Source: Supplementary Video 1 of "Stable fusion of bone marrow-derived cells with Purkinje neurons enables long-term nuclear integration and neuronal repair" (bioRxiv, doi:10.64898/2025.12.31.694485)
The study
The authors use two-photon imaging through a cranial window over the cerebellar vermis of living mice to study bone marrow-derived cells, Purkinje neurons and possible fusion between them. L7Cre-2 mice (Cre in Purkinje neurons) were irradiated and given bone marrow from donors expressing EGFP ubiquitously. A Cre-dependent AAV encoding tdTomato was later injected at the window site.

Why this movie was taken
It is part of the basic real-time description of the two cell types in the intact cerebellum. Magenta is tdTomato, marking Purkinje neurons; cyan is EGFP, marking donor bone marrow-derived cells. One panel, time series, mouse anaesthetised. The printed clock runs from 00:00 to 03:19, apparently min:s. The caption gives 0.4 frames/s, shown at 10 frames/s; this does not fit the clock, which works out at about 0.4 s per frame over about 500 frames, so the true interval is uncertain. Scale bar 50 µm.

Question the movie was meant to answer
What do the bone marrow-derived cells look like, and how do they behave over time in relation to the Purkinje neurons?

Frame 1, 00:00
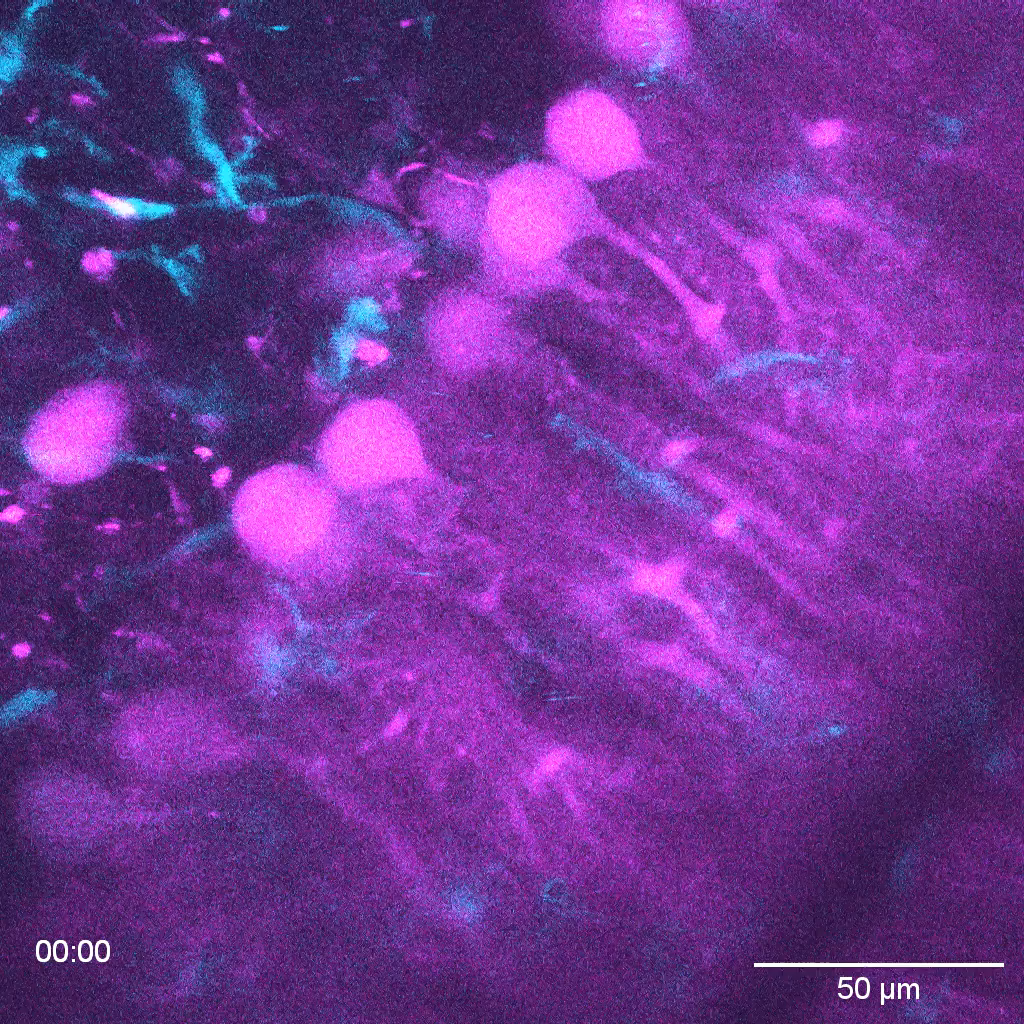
The Purkinje neurons form a single layer of cell bodies between two cerebellar territories. Their tdTomato-filled somata, about 20 µm across, line the border, and their dendrites fan into the molecular layer, where parallel and climbing fibres contact them. On the other side lies the granule layer, dark because granule cells lack Cre; the small tdTomato profiles there are probably Purkinje axons and collaterals cut by the optical plane, some perhaps swollen.

The EGFP cells descend from the transplanted marrow. Irradiation is known to let such cells enter the brain and become microglia-like macrophages, which normally survey tissue with motile processes and clear debris. These fit that identity: several are branched, others elongated, perhaps along vessels, and they occupy both layers, including the spaces beside Purkinje somata. Short EGFP dashes in the molecular layer could be blood cells caught mid-flow by the scan.

The recording asks whether these cells move, extend processes or engage the neurons. At the start, no Purkinje soma is clearly filled with EGFP, so there is no evident fused cell. In the granule layer, one elongated EGFP cell overlaps a tdTomato profile, and another abuts one; contact, engulfed neuronal material or simple overlap in depth are all possible.

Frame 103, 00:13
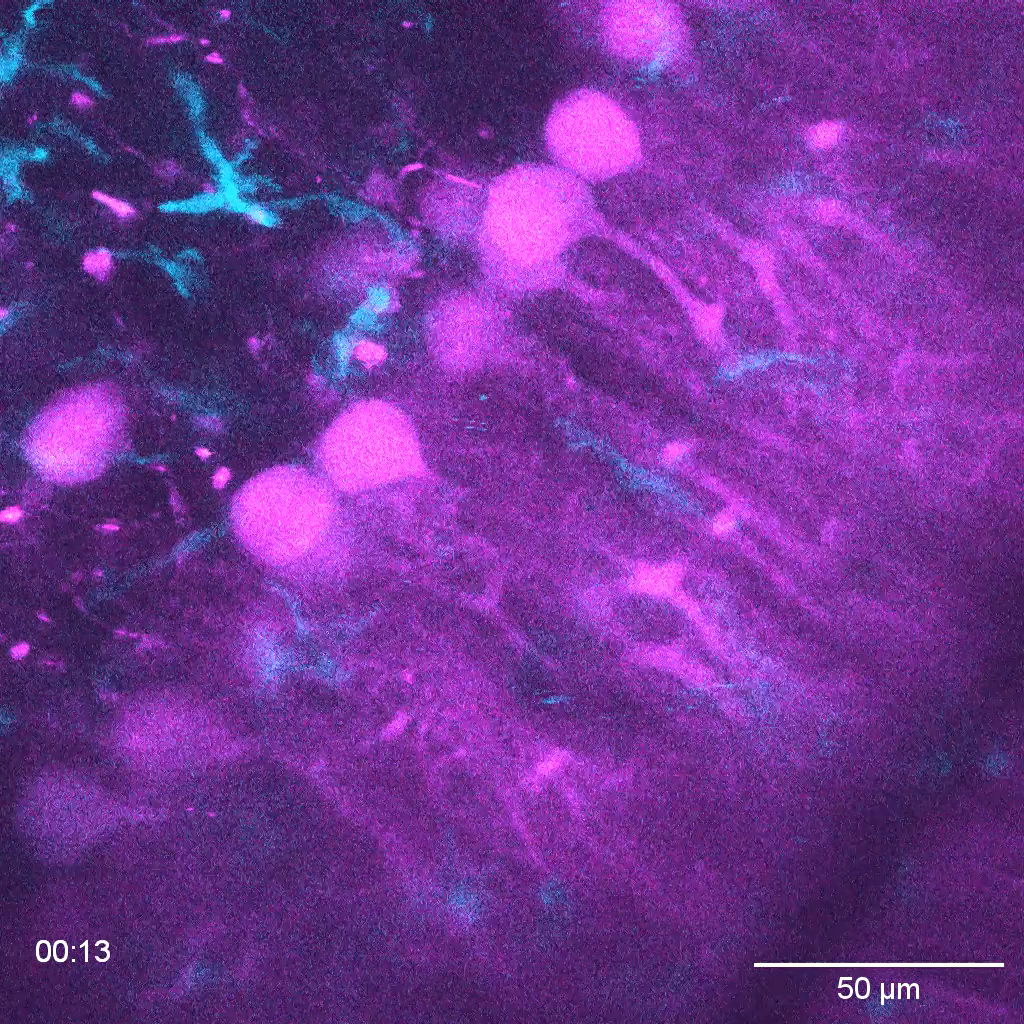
One EGFP cell is now crawling through the granule layer while its neighbours stay put, so the marrow-derived cells include at least one mobile member. The elongated cell slides about 20 µm lengthwise, passing the tdTomato profile it overlapped and then crossing the base of the branched cell, with its front reaching another small tdTomato profile. The first profile stays behind, intact, which favours passing contact or overlap in depth over engulfed material. Its compact, sausage-like shape suggests a leukocyte or monocyte, in tissue or along a capillary. The printed clock gives about 1.5 µm/s, or 90 µm/min, too fast for ordinary crawling; the caption's rate would give roughly 15 µm/min, within the 9 to 36 µm/min known for monocytes patrolling vessels elsewhere (PMC5742122).

The branched cells hold position, as microglia-like cells do. The EGFP structure beside the Purkinje layer lengthens away from a stationary tdTomato profile and narrows to a waist, so it could be one cell reshaping its processes or two bodies drawing apart. An elongated EGFP cell at the edge of the field has largely left view. The changing dashes still fit flowing blood cells, and the Purkinje somata look unchanged.

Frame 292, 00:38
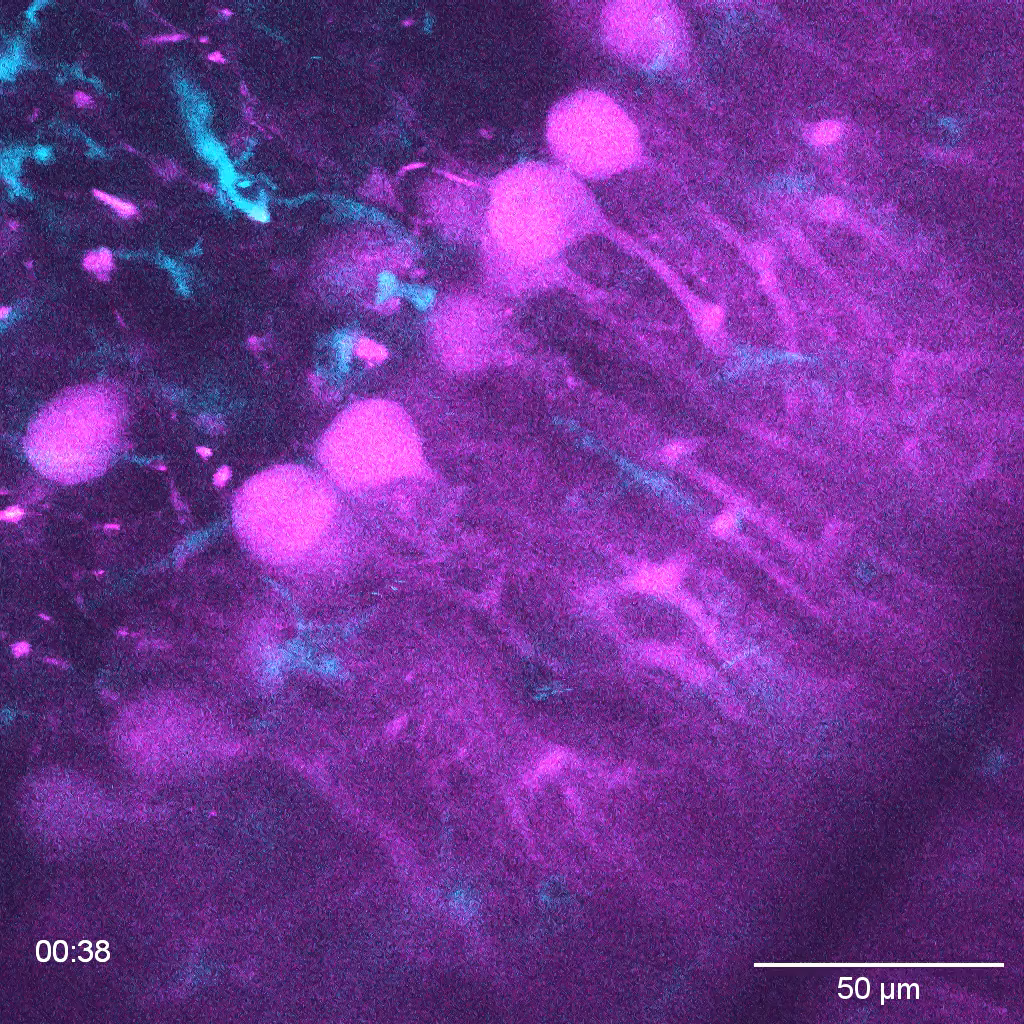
The mobile EGFP cell stops beside the branched cell. Its tail draws in first and its front advances about 6 µm past the small tdTomato profile, then the front pulls back by about 8 µm, leaving a compact mass with a small hooked protrusion. This pause and reversal suggests active, actin-driven probing rather than passive carriage by blood, though it could also have turned out of the optical plane. By contrast, rounded EGFP bodies flash up at the branched cell's base at 00:19 and 00:23 for no more than a scan or two, as cells carried by blood would.

A second mobile element appears at the Purkinje layer. The brighter end of the EGFP structure there advances about 9 µm, becomes two-lobed and separates in this plane from the part that stays against the tdTomato profile. This looks like one cell leaving a stationary, microglia-like neighbour, although a link out of focus is possible. The front now lies between two dimmer Purkinje somata, where contact is possible, but neither soma visibly gains EGFP, so there is no sign of fusion.

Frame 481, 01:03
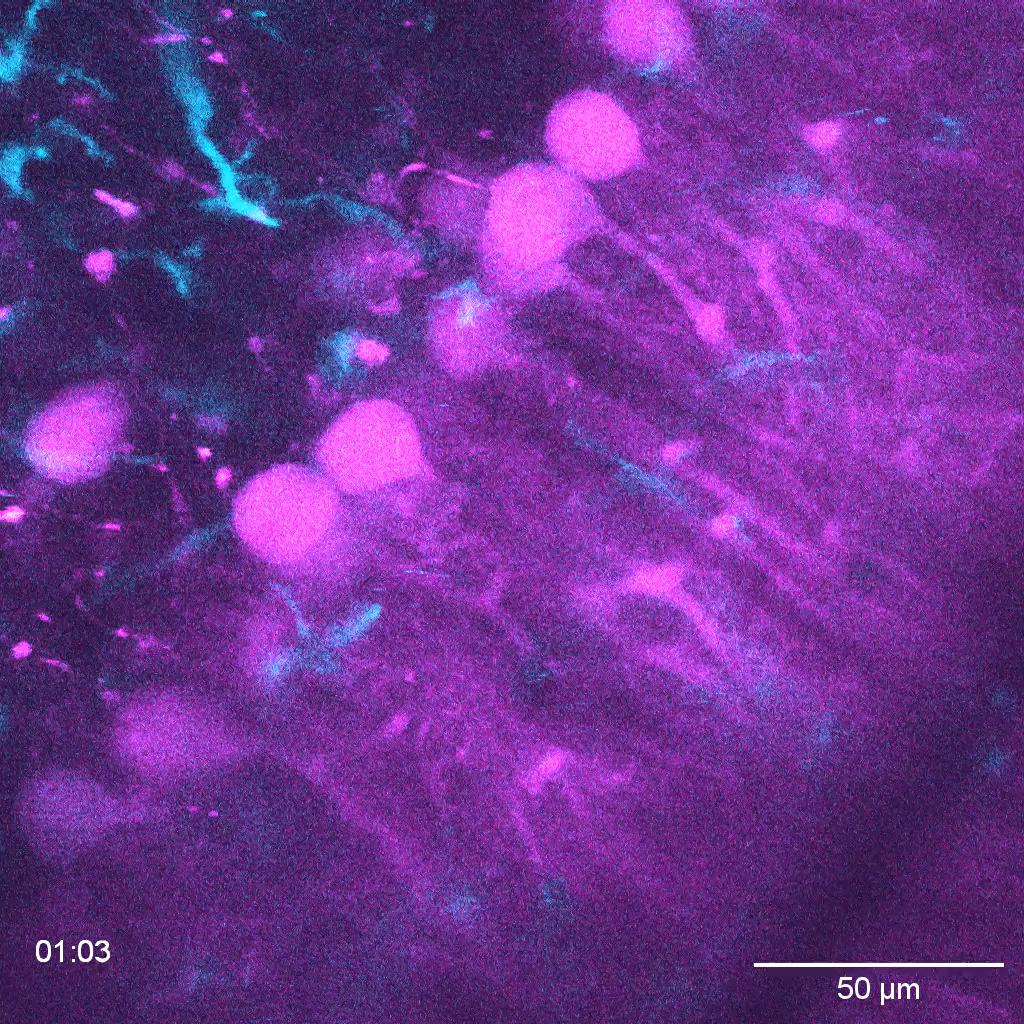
The mobile EGFP cell at the Purkinje layer has now reached a neuron. It travels about 12 µm, most of it early in the interval, flattens along the upper margin of the dimmer Purkinje soma, and then lies as a small patch over it. The EGFP partner beside the tdTomato profile stays behind, which favours two separate cells. The EGFP remains confined to that patch. Fused cells would be expected to share soluble EGFP through the soma, so contact, or overlap in depth, fits better than fusion.

In the granule layer, a new EGFP cell squeezes past the one that had stalled. A sausage about 12 µm long and 5 µm wide appears in the slender process at 00:41, slips into the base of the branched cell, rounds up there for some 2 s, then moves up its thick arm by 00:48, while the stalled cell keeps its tip at the tdTomato profile. A curved body fills the same process for a single scan at 01:00. Fast passage, moulding to a narrow track and dashes along it make a perfused capillary the best explanation, with the branched cell applied to it.

Below the layer, one arm of another branched cell becomes a bright, thick rod, either a filling process or a further cell arriving along it.

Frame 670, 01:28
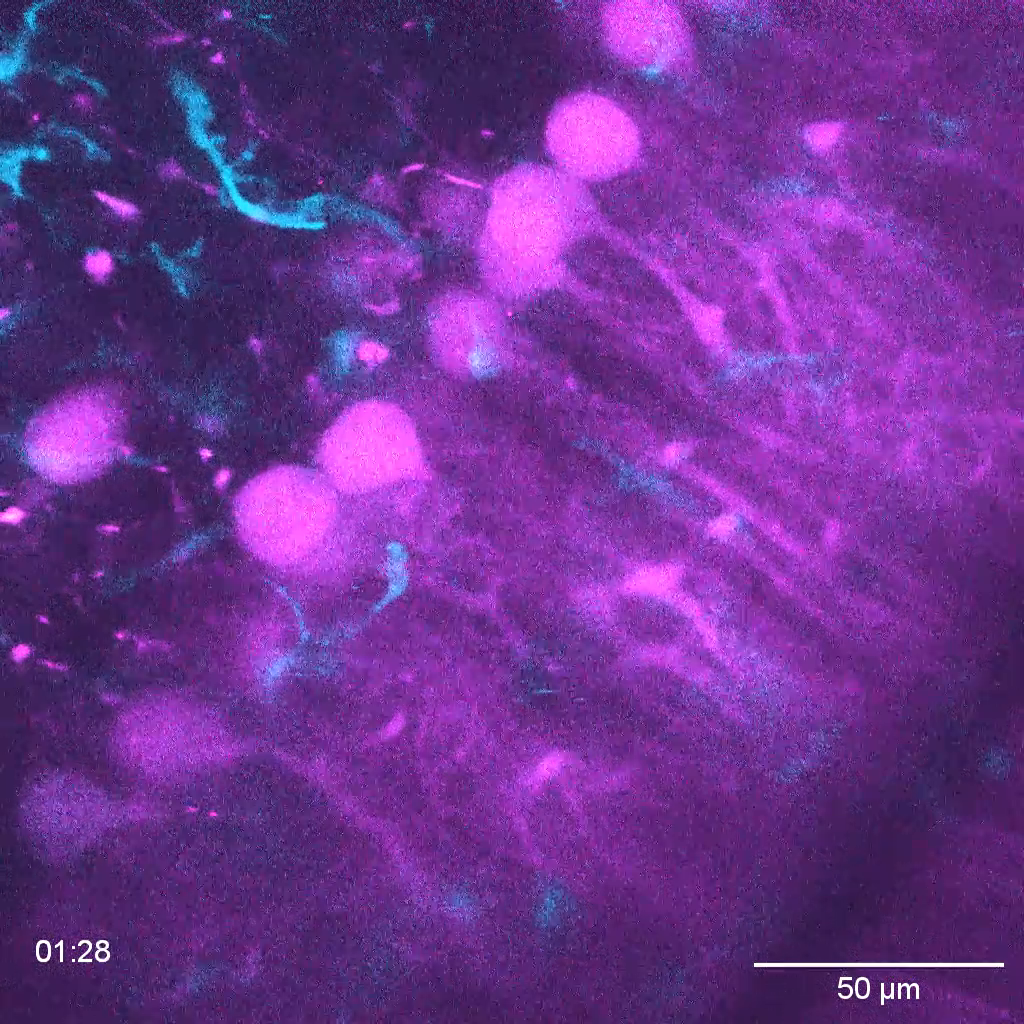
The EGFP cell on the dimmer Purkinje neuron crawls across the soma instead of merging with it. Its body shifts about 11 µm, from the upper margin to the lower molecular-layer side, and repeatedly changes shape: compact, then forked, then a rounded head with a thin trailing strand. EGFP stays within this outline and the soma keeps its tdTomato, which weakens the case for fusion and suggests an amoeboid cell moving over, or just above or below, the neuron.

The rod below the layer now looks more like a migrating cell than a filling process. It bends toward the paired Purkinje somata, its knobbed front advancing roughly 14 µm, more than half of it late in the interval, while a thin tail still links it to the stationary branched cell.

In the granule layer, the cell stalled at the branched one probes the slender process in steps. Its front pushes about 9 µm toward the Purkinje layer by 01:13, slips back about 5 µm by 01:19 and advances again by 01:28. Around it, blood seems to carry other cells: the body that had filled the upper arm drops out of view within about a second at 01:04, and oval bodies appear for a scan or two at 01:13, in the slender process and in the gap between it and the settled EGFP cell at the Purkinje layer, which suggests a capillary branch there. The neurons show no visible response.

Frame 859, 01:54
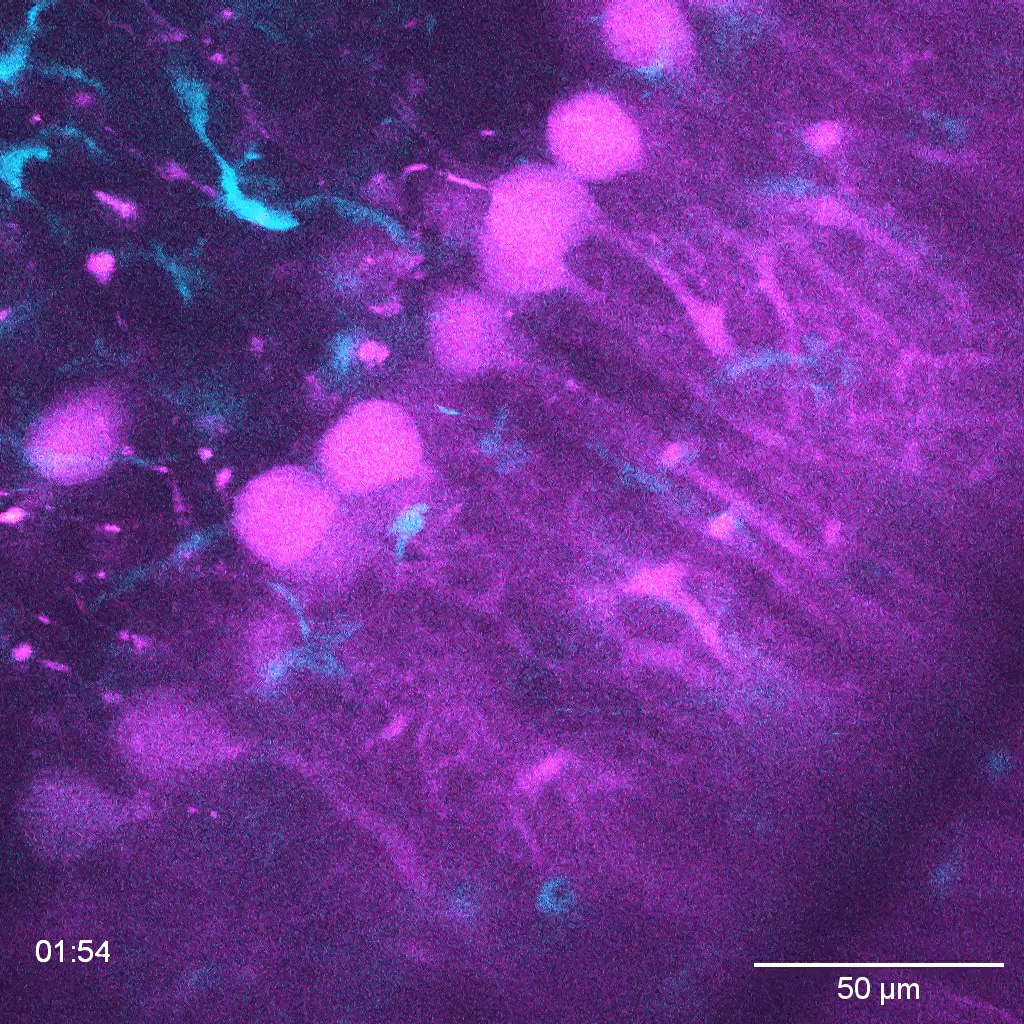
The EGFP cell that crossed the dimmer Purkinje neuron has now left it. It forks at the lower margin, rounds up beyond the soma, then moves on more slowly into the molecular layer, travelling about 17 µm in all, mostly early, and fading into a small, dim, irregular shape as it probably leaves the plane. The neuron keeps its outline and tdTomato and no EGFP patch remains, so this was passage across or past the soma, with no sign of fusion. Brief dashes mark a capillary beside its path, but hardly any fall on the path itself, so the cell may be crawling through tissue; a capillary it plugs, or one out of plane, remains possible.

Below the paired Purkinje somata, the knobbed cell advances about 10 µm and draws in its tail, losing its visible link with the stationary branched cell, which supports a separate migrating cell.

In the granule layer, a thick EGFP body slides about 20 µm down the upper arm into the bend between 01:33 and 01:47, leaving the upper arm thin and the bend thick, while the front draws back about 6 µm. The branched cell's fine side processes largely stay put, so this is probably a separate cell gathering itself along the branched one rather than a process changing shape.

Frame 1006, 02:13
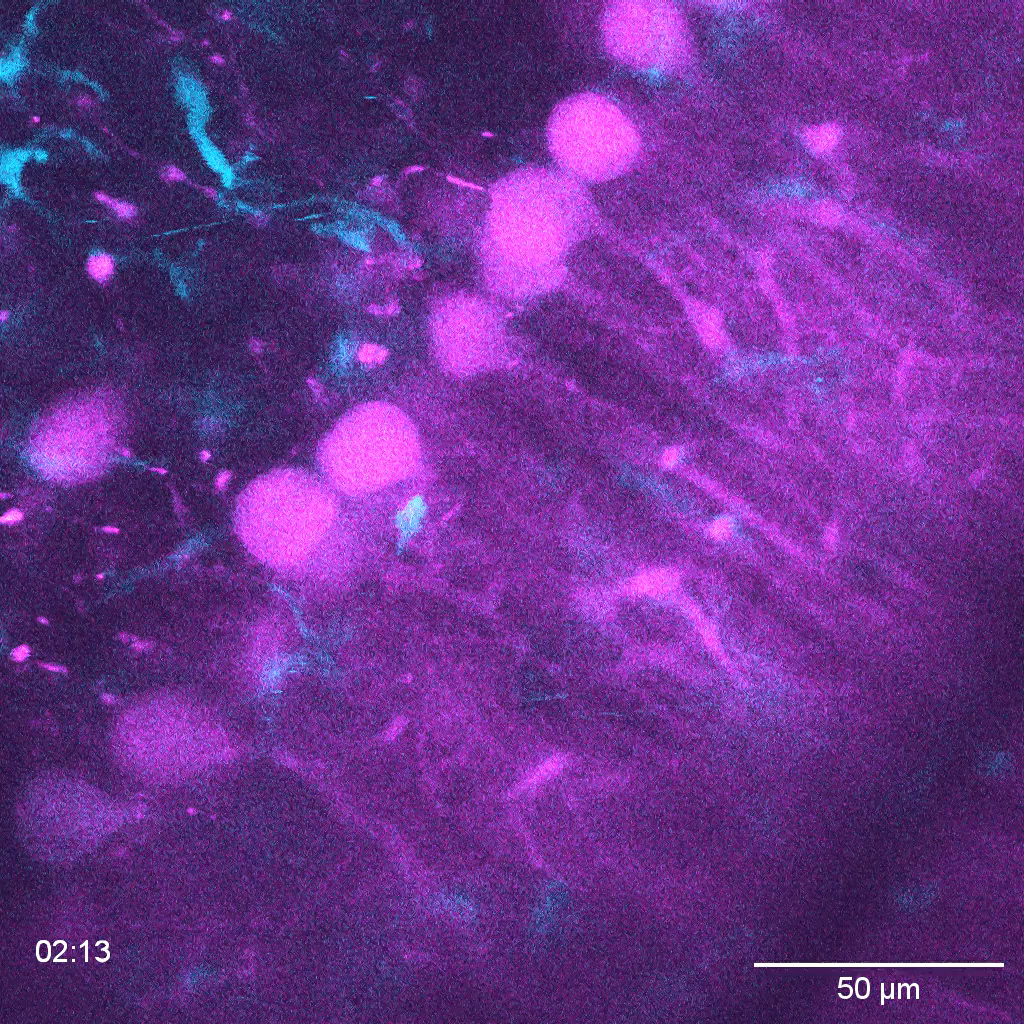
The granule-layer arm now separates into two EGFP bodies, which supports one cell sliding past or along another. The bend lengthens along the slender process toward the Purkinje layer, and by 02:04 a compact body has detached, about 15 µm farther on. It then stalls and changes shape, while the upper rod stays behind, thick again. Long, thin EGFP streaks beside this path at 02:13 suggest fast blood flow, so the slender process may follow a capillary, with the mobile cells inside it or on its wall. Movement followed by a stall would fit a leukocyte crawling along a vessel.

The knobbed cell below the paired Purkinje somata forks, reaches toward a nearby tdTomato process, then retracts and rounds up, with almost no net travel. This looks like amoeboid probing, though contact is unproven. The cell that passed the dimmer Purkinje neuron has nearly faded from this plane. The somata show no EGFP filling, so there is still no sign of fusion.

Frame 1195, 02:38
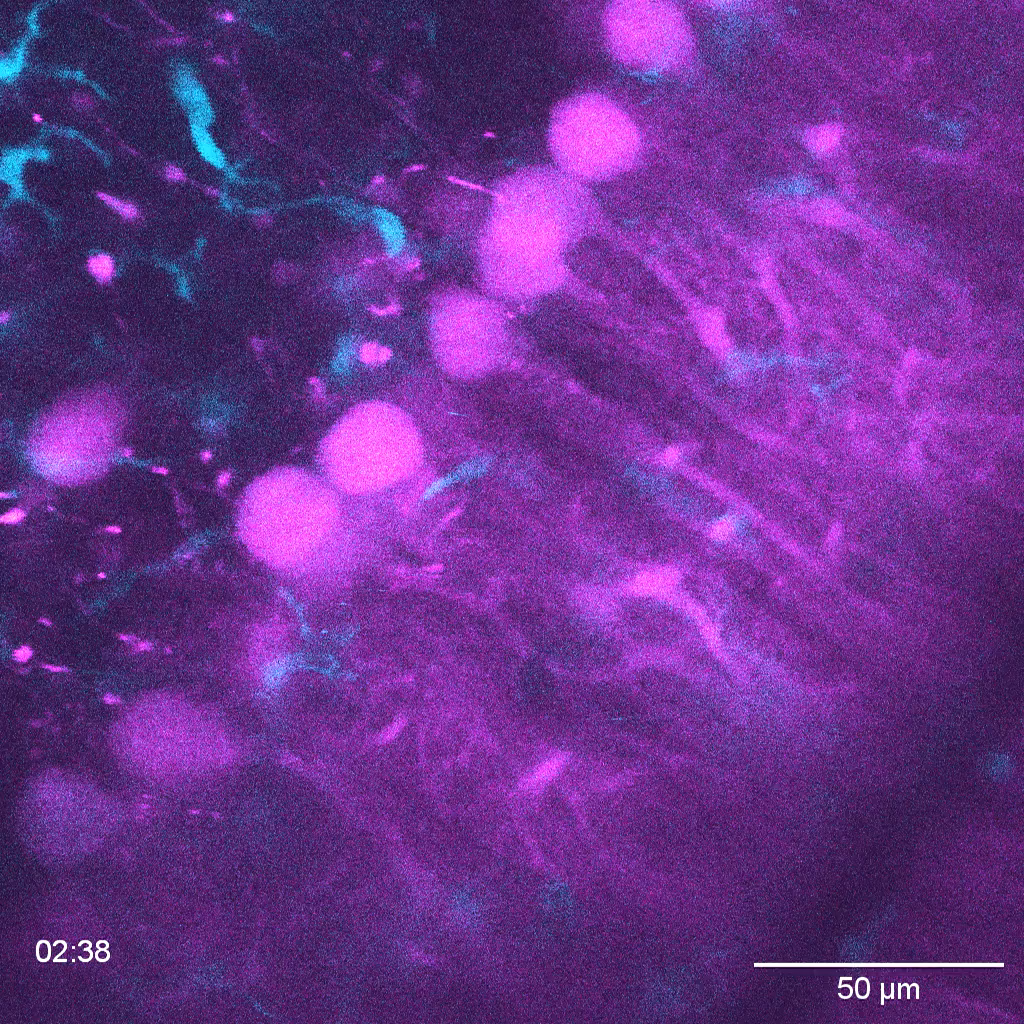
The knobbed EGFP cell below the paired Purkinje somata commits to a direction after its pause. It lengthens, broadens at the end facing the molecular layer and then slides that way, shifting about 12 µm past the neighbouring soma and ending as a thin, tapered body. Broad front and trailing tail are typical of amoeboid crawling. The tdTomato process it reached toward stays behind, so any contact was temporary. The dashes run along the track where this cell first appeared, below the layer, and scarcely along its new course, so it has probably left that capillary's line and may be crawling through tissue.

In the granule layer, the stalled EGFP body stays irregular until about 02:22, then moves roughly 8 µm to the bend of the slender process and becomes a smooth, curved sausage that holds there. Behind it, another sausage about 13 µm long appears in the same process for a single scan at 02:28, and a rounded cell at the branched cell's base for a scan at 02:33. Blood-borne cells therefore seem to pass close by while this one stays attached, which strengthens the case for a leukocyte adhering in or along a perfused capillary.

The branched cells and upper rod remain in place, and the Purkinje somata show no EGFP filling.

